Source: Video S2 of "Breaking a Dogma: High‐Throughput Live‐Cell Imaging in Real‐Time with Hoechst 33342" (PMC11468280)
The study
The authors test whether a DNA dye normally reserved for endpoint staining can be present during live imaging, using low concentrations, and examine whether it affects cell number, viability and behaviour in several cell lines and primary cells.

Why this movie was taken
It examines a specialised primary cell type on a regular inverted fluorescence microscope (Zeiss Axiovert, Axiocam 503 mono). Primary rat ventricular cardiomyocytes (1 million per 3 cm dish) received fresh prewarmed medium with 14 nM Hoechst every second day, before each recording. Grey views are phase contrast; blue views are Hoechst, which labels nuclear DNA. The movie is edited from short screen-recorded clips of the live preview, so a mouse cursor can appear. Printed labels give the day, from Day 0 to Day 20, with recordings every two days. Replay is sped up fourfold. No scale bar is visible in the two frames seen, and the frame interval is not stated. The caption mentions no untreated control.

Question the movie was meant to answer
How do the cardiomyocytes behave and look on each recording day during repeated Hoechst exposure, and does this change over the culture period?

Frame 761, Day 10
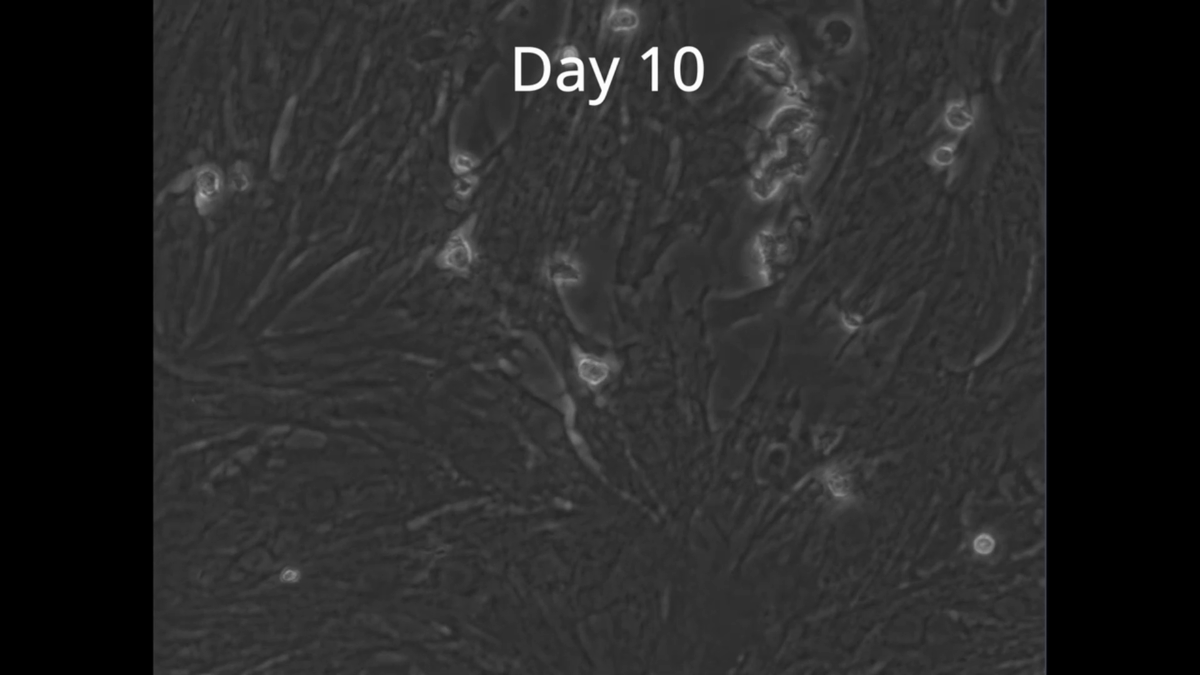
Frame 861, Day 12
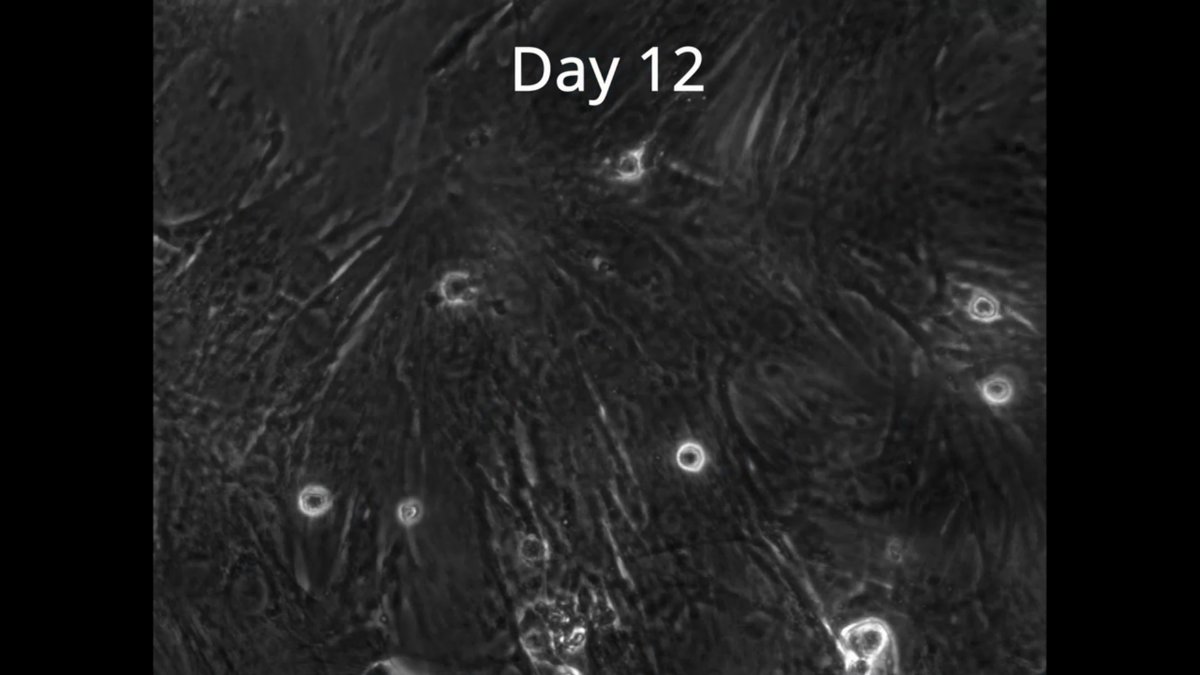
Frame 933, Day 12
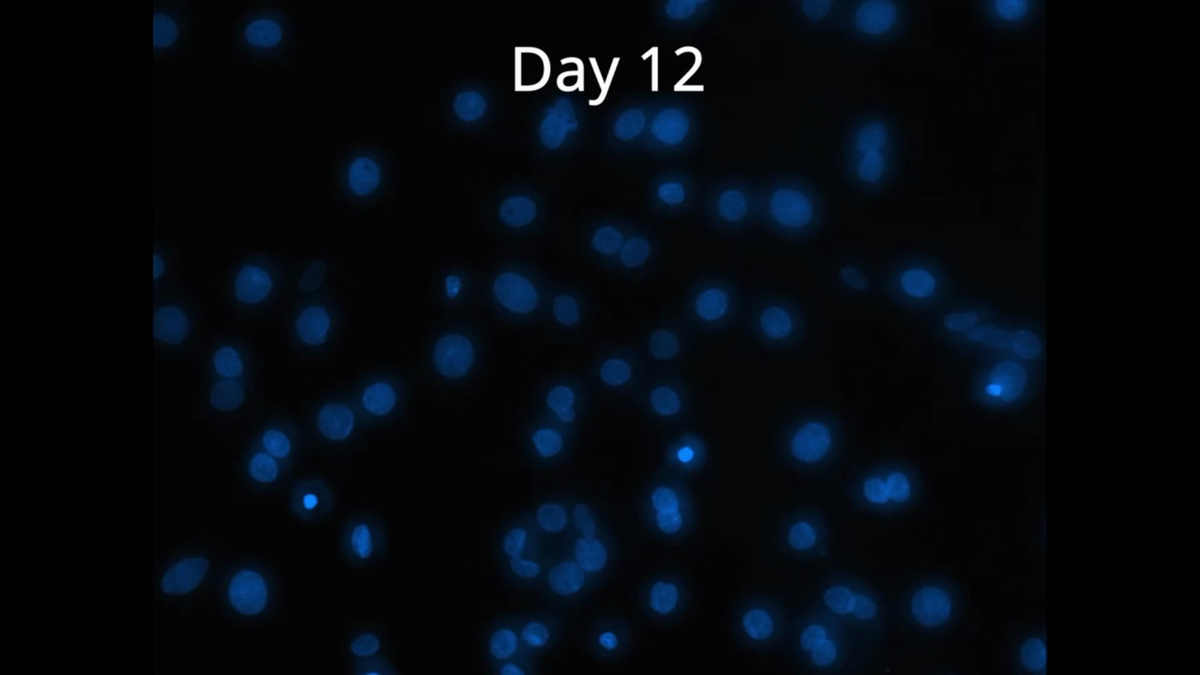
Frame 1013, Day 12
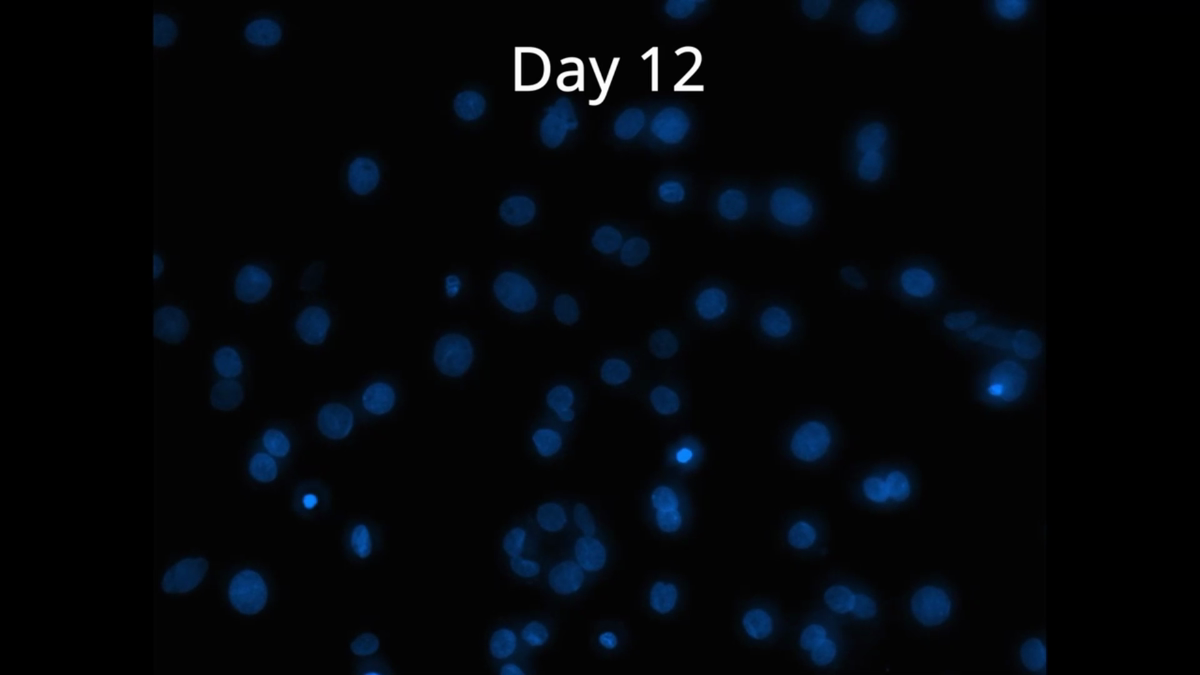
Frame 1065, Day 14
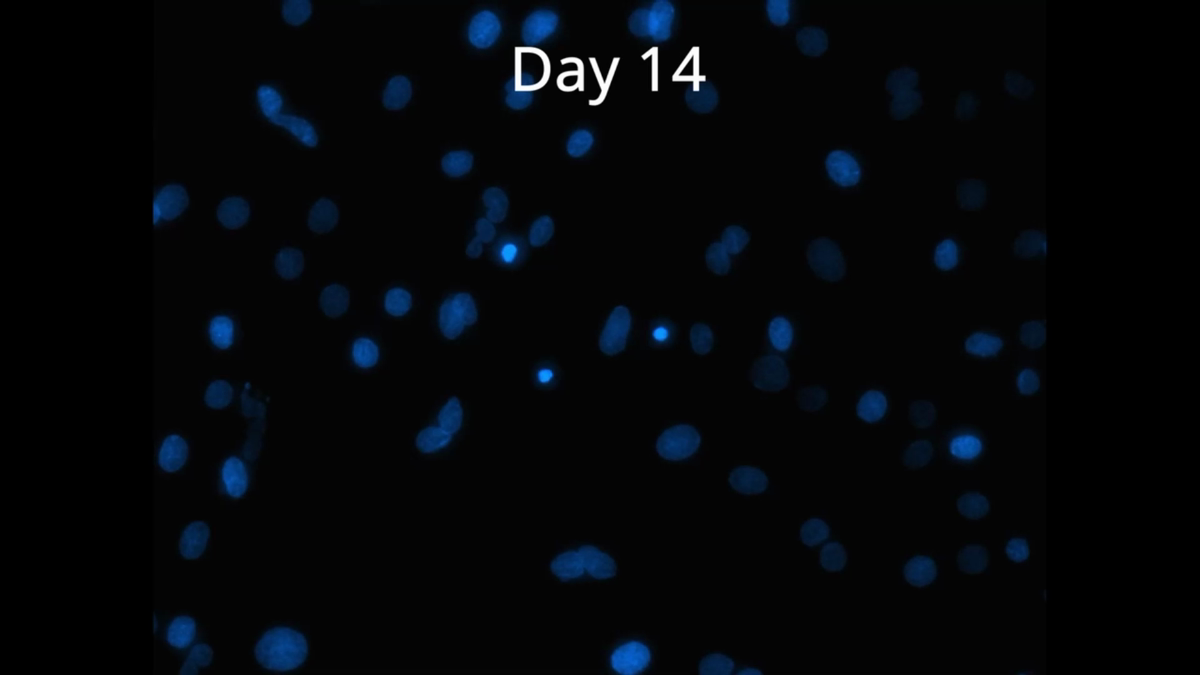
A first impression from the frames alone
Adjacent cell groups beat at close to a 1:2 ratio, and the ratio persists in two separate clips. Seen (frame analysis in the notes): the middle group moves about every 14 frames in phase and 15–16 under Hoechst, while its neighbours move about every 7 and then 8. Both slow slightly and keep nearly the same ratio. Known: a poorly coupled region can answer every second impulse, and non-myocytes can slow or block conduction. Inference: a ratio held while both intervals change favours 2:1 block over two independent pacemakers, which would have to slow together by chance or because of a shared factor such as cooling. Few beats are sampled, so the ratio is only approximate.

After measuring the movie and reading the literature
Heart cell strips beat at half neighbours' rate
In one field of cultured rat heart cells on day 12, several strips of cells contracted at about half the rate of the cells between them, but the film cannot show whether the fast cells were driving the slow ones.

First, what is missing: no voltage, calcium or pacing test exists, and the timing tests that could be run do not establish locking. The claim that slow cells are blocked at every second beat remains open.

What is seen is solid. In one Day 12 field, two rhythms coexist. Of 60 Hoechst-stained nuclei tracked, 25 had a clear period: 17 at 7.5-8 frames, 7 at 15-16 and one slow drift. None fell between 8.3 and 14. The ratio is 1.991, with a 95% range of 1.953-2.035. In the phase-contrast clip just before, the slow period is 13.6-13.7 frames and the fast about 7.1.

The first reader's layout needs correcting. Slow cells form several strips, with fast cells between them, rather than one middle group. Phase-contrast islands move at nearly the same phase, which suggests one linked slow network (inference).

Is the ratio exactly 1:2? The two clips disagree. Hoechst allows 2; phase contrast gives 1.907 (1.837-1.995), just excluding it, though its fast beat has only 2.3 images per cycle. Relative phase slips 33 and 25 degrees between the halves of the two clips, in the same direction. I had first read a shared timing irregularity as coupling, but random irregularities of the same size do as well in 22% and 26% of trials, so I withdraw it. For the same nuclei, phase differs by about 35 degrees between clips, which chance gives one time in five. Both rates slow, but cooling would slow independent pacemakers similarly, so the first reader's main argument does not discriminate.

I give coupled half-rate response 0.45, independent networks 0.42, alternans 0.09 and artefact 0.04. If playback is 25-30 frames per second (assumed), the fast rate is about one beat per second, slow for ordinary refractory block.

The method does not generally create such splits: phase clips from Days 10, 16, 18 and 20 and the Day 14 Hoechst clip show one dominant period. Day 14 phase and Day 16 Hoechst were too short to judge.

The paper says only that the cells keep beating. No cardiomyocyte data appear in its five figure files or the supplementary text. The nearest paper I opened, PMC5081362, describes conduction block and ectopic beating in myocyte-myofibroblast tissue, without this pattern in passages read. What remains is one real example of a familiar sort of behaviour, its cause undetermined and, without an untreated control, not attributable to Hoechst.

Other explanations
1. Two independently paced networks with rates near 1:2: 0.42. For: phase-contrast ratio below 2, phase slip in both clips, common cooling or medium change would slow both by similar fractions so a kept ratio does not prove block. Against: a Hoechst ratio this close to 2 needs some luck (a few percent, rough guess, no measured prior).

2. Alternate weak or silent beats in the slow cells (alternans): 0.09. No clear intermediate deflection seen in slow traces; electrical activity unknown.

3. Sampling or processing artefact: 0.04. Against: both periods occur in the same frames, in two imaging modes, in compact strips; other days show one period with the same analysis. Alias values for the fast period would give ratios near 3.2 and 2.6 (arithmetic). Intensity frequency-doubling is contradicted by nuclear displacement.

Passive pulling may explain why individual cells follow a group, but not two rates.

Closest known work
Nearest opened: PMC5081362 (passages). Model of neonatal rat myocyte-myofibroblast tissue, reviewing cultures in which myofibroblasts slow conduction, cause block across long inserts and induce ectopic beats. Same: a mixed culture offering both leading explanations (block, extra pacemakers). Differs: no '2:1' match and no spontaneous half-rate strips in passages read.

PMC3564921 (opened, passages): heterocellular rat monolayers, reports block at fibroblast inserts over 300 µm. Differs: reentry and conduction.
PMC3123623 (opened, passages): cardiomyocyte networks joined by fibroblasts synchronise; no 1:2 found.
PMC517946 (opened, passages): two rat cells or groups synchronise.
PMC4452796 and PMC9541716 (opened, passages): unstable or complex spontaneous activity in monolayers; no 2:1 found.
PMC5644204, PMC6864514, PMC5431527 (opened, keyword search): nothing relevant.
PMC4935945: abstract only.
Left as new: one description of interwoven half-rate strips in a day-12 culture. That 2:1 block, n:m locking and independent foci occur in heart tissue and culture is established knowledge, not verified by a paper opened here.

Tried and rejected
Rejected as support: improvement of the fast fit when slow timing is used as clock (0.44 to 0.49 and 0.60 to 0.71), because random warps match it in 22% and 26% of trials. I had counted this as evidence in my first draft.

Rejected as support: persistence of the ratio while both slow, since a shared factor does the same.

Rejected as explanations: aliasing, duplicated frames (none in Day 12 clips), fading (detrended), intensity frequency-doubling, and a tendency of the method to create 1:2 splits (single periods on other days).

Unresolved: odd/even beat of the 7 slow nuclei, whose sign could not be fixed.

Checks failed on syntax, a check returned nothing; rerun as 12, 16, 13. A check (attempt to open the main movie's presumed file) was refused.

